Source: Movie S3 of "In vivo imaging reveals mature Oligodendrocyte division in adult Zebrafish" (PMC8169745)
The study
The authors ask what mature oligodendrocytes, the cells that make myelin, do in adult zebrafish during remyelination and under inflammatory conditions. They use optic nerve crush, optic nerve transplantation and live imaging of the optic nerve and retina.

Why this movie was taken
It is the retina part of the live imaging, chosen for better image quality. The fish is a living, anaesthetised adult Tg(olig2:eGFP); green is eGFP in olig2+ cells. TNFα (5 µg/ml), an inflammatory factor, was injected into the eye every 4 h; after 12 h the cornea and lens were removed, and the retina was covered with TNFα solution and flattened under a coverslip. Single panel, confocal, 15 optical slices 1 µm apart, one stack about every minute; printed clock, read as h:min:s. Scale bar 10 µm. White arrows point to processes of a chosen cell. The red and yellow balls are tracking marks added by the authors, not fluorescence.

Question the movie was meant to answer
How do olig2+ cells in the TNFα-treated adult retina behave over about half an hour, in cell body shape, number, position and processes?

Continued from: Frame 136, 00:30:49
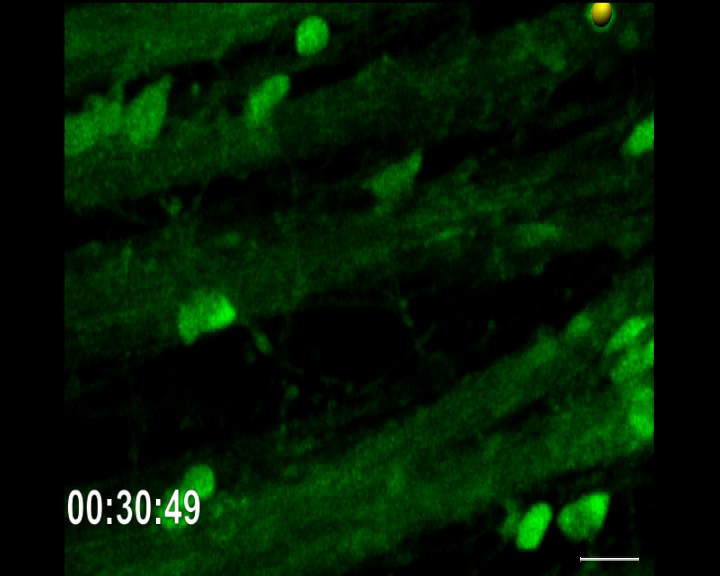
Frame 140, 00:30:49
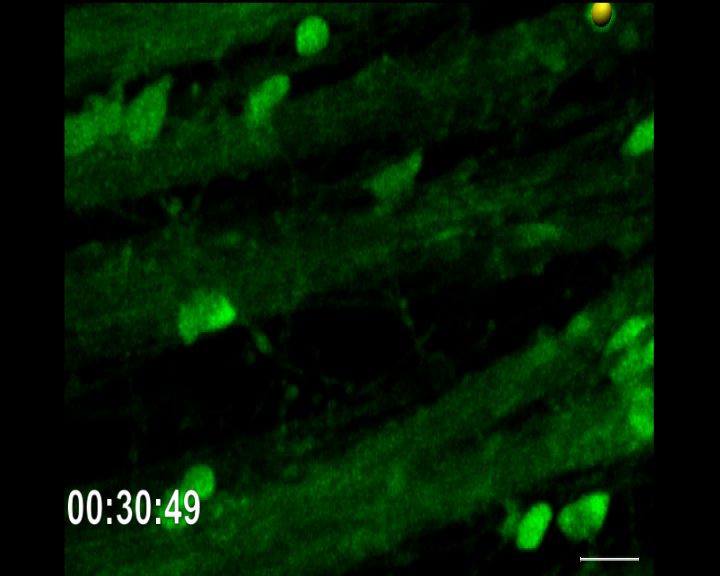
The olig2+ cells have had no further time to act: the clock still reads 00:30:49 and every body and process is unchanged, so this is the same time point held on screen. The second cell's 5 µm gap and the first lobe's position at the field edge therefore gain no extra support. The second separation rests on three distinct time points spanning about two minutes.

My preference for division deserves a stronger qualification. Neither cell rounded up clearly before it necked, as a dividing cell often does. The first was tapered and apparently branched before it sent out its slim lobe. The second was already elongated by 00:06:57 and had a bright front and a dimmer base by 00:10:48, many minutes before its neck formed. Incomplete rounding does not exclude division in a branched precursor, but a body moving out along a process, or two apposed cells parting, remain serious alternatives for both.

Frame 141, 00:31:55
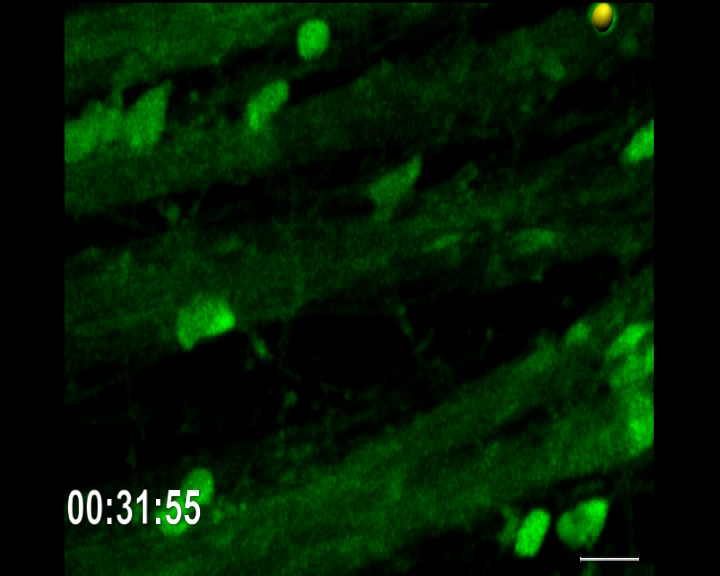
The olig2+ cells make no new separation over these 66 s that can be seen clearly, and the first cell's travelling lobe has nearly stopped. The retina drifts about 1 µm and carries the lobe most of that way, leaving a net advance of only a few tenths of a micrometre against the tissue. The drift also brings more of the lobe into view, making the slowing I reported less likely to be an effect of the field edge. Reduced traction or new adhesion could explain this, but one interval cannot show that migration has ended.

The second cell's two bodies keep easing apart. Their centres gain nearly 1 µm and the dark gap widens to about 5.5 µm, with no visible thread. The rear body looks slimmer and slightly notched, and the first lobe's partner loses some of its side corner; both changes are small enough to be depth.

Near the lower edge, the cell that grew a round head now shows its base emerging beyond the clock, so head and base are well spread. The clock hides the junction, so whether they have parted cannot be told. Several lower-gap processes persist.

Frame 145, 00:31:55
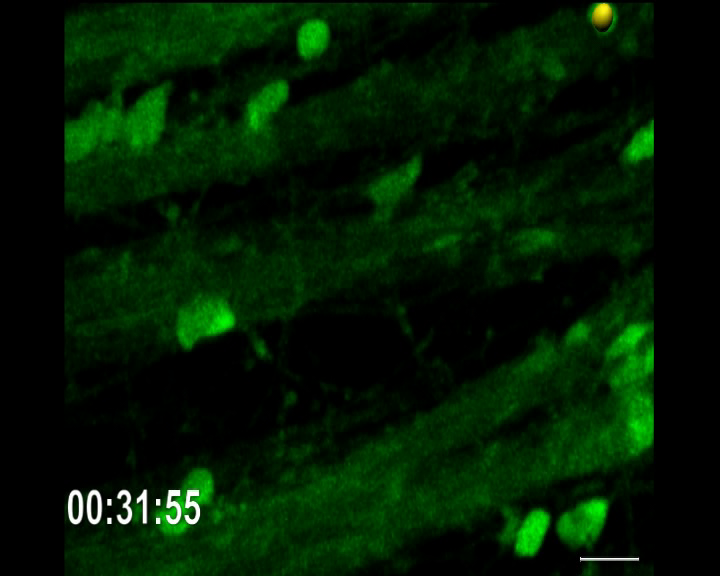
The olig2+ cells have had no further time to act: the clock still reads 00:31:55 and every body and process is unchanged, so this is the same time point held on screen. The first cell's near-stop therefore still rests on a single interval. The tracking mark also covers most of that lobe, leaving only a thin rim of eGFP, so its shape cannot show whether it is settling, rounding or still polarised for movement.

The second cell's separation now rests on four distinct time points, from 00:28:38 to 00:31:55, with no visible thread in any of them. That makes a brief depth change an unlikely explanation for the gap, but it does not distinguish division from a body or piece of cytoplasm detaching along a process. The lasting eGFP in all four resulting bodies argues against prompt lysis, though it does not show that each has a nucleus.

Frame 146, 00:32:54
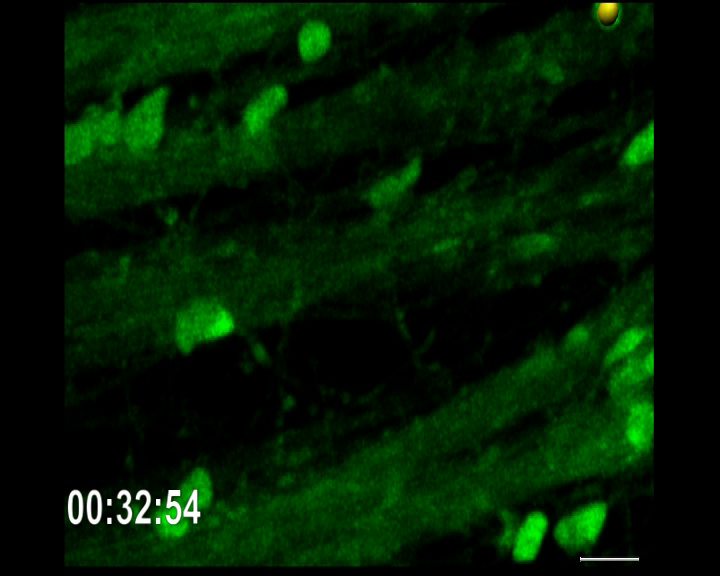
The first cell's travelling lobe is on the move again, so its near-stop was a pause. Over these 59 s it advances about 1 µm further toward the field edge while the retina drifts roughly 0.6 µm the other way, giving about 1.5–2 µm/min against the tissue. This argues against reduced traction or new adhesion as a lasting change. Stop-and-go movement probably reflects cycles of grip and release. The partner left behind becomes more spindle-shaped as its side corner thins further, the same trend as in the last interval, so slow reshaping gains a little on depth.

The second cell's two bodies remain separate for a fifth time point and ease apart by nearly another micrometre. The gap is now about 6 µm against about 4 µm when the neck was lost. This is slow parting without the first lobe's dash, and no thread is visible.

At the lower edge, the third stretched cell shows a rounded head and a rounded base on either side of the clock, with the junction still hidden.

Crowded bodies at the end of the lower bundle show clearer outlines, and nearby diffuse eGFP thins too, so depth explains this better than new divisions. Several lower-gap processes, one forked, persist.

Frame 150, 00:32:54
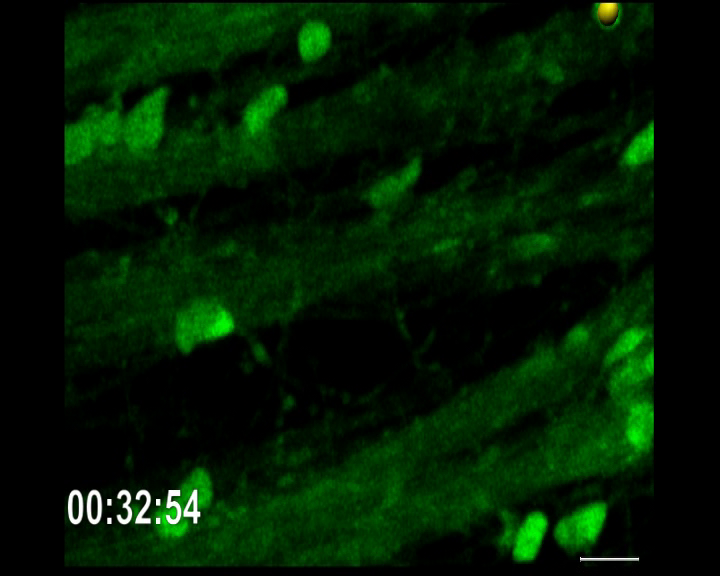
The olig2+ cells have had no further time to act: the clock still reads 00:32:54 and every body and process is unchanged, so this is the same time point held on screen. The first lobe's restart therefore rests on one interval, as its near-stop did. The tracking mark hides most of that lobe at the field edge, so "stop-and-go" was worded too firmly; uneven speed is all that is shown.

The firmer result is selective remodelling. Over about 33 minutes of imaging in TNFα, two cells stretched, necked and each yielded two eGFP-filled bodies. A third, at the lower bundle, stretched into a head and a base whose junction the clock hides. Most other neighbours kept their places and several fine processes stayed. The two visible separations then diverged: one front body travelled tens of micrometres, whereas the other eased only about 2–3 µm farther from its partner in over four minutes. Separation therefore does not by itself launch fast migration. If these are divisions, daughter motility probably depends on something further, such as local adhesion or guidance along the bundle.

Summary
In the adult zebrafish retina, olig2+ cells lie along what are probably axon bundles, with fine processes crossing the gaps. After 12 h of TNFα most bodies keep their places, apart from shared tissue drift, but several remodel, three of them strongly.

The marked cell extends a slim lobe by 00:06:57, becomes a dumbbell at 00:09:43 and draws its neck into a thread by 00:12:58. The tether is no longer visible by 00:14:03. The front lobe then travels at uneven speed and ends roughly 45 µm from its stationary partner. The upper cell is elongated from 00:06:57, has a bright front and a dimmer base from 00:10:48, necks by 00:27:33 and shows a gap from 00:28:38, which widens from about 4 to 6 µm. The pointed cell at the lower bundle grows a shoulder lobe from 00:10:48 that becomes a round head; its junction with the base ends up behind the clock. One cell of the upper cluster also pushes out a pointed lobe.

Actomyosin probably drives necking and travel. Division is a leading reading, but no chromatin is seen and neither separating cell rounds up clearly first. Most processes stay, including the arrowed one crossing the right part of the lower gap. They look sparser late on, partly because the eGFP signal of the middle bundle falls by about 40%, so bleaching may contribute as well as depth or real loss.

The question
The movie answers partly. Cell bodies are dynamic: two stretch, neck and separate (00:06:57–00:14:03 and 00:23:33–00:28:38), a third stretches similarly, and one product migrates (00:14:03–00:32:54). Visible body number rises by two for certain, which is consistent with division, with a body moving out along a process, or with apposed cells parting. For processes, no general retraction accompanies this. One process in the upper gap loses its visible link to the bundle above between 00:09:43 and 00:11:53 and ends in a bulbed fork, which may be local withdrawal. Branches suggest differentiated cells, but olig2 also labels precursors, so maturity is unproven. Without an untreated, similarly exposed retina, TNFα cannot be named as the cause. In the authors' optic nerve movies after transplantation, olig2+ bodies also join and part within minutes without added TNFα being described, so parting alone is not specific to it.

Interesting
1. The lobes of the remodelling cells all lean toward the same side, oblique to the bundles, yet the outcomes differ: one front body travels far, the other only eases apart. Shared guidance or strain in the flattened retina could set the direction, and local adhesion the outcome. The pattern is clear but the cases are few. Test with nuclear and membrane reporters, longer tracking and myosin inhibition.

2. Some processes carry rounded swellings. One near the lower arrows is present from the start, one beside the bundle-edge cell appears by about 00:09:43, and the fork in the upper gap ends in a bulb by 00:14:03. Beading could mean injury, retraction or cargo. I am fairly sure of the swellings, but unsure of their cause or owner. Test with single-cell labelling, calcium imaging and a vehicle-treated retina.

3. The lower pair starts joined, repeatedly loses and regains contact, and ends with a gap of about 2 µm. These could be recent sisters or neighbours with reversible contacts. Confidence is moderate, because depth affects the junction. Test with clonal multicolour labelling and a membrane reporter in deeper stacks.

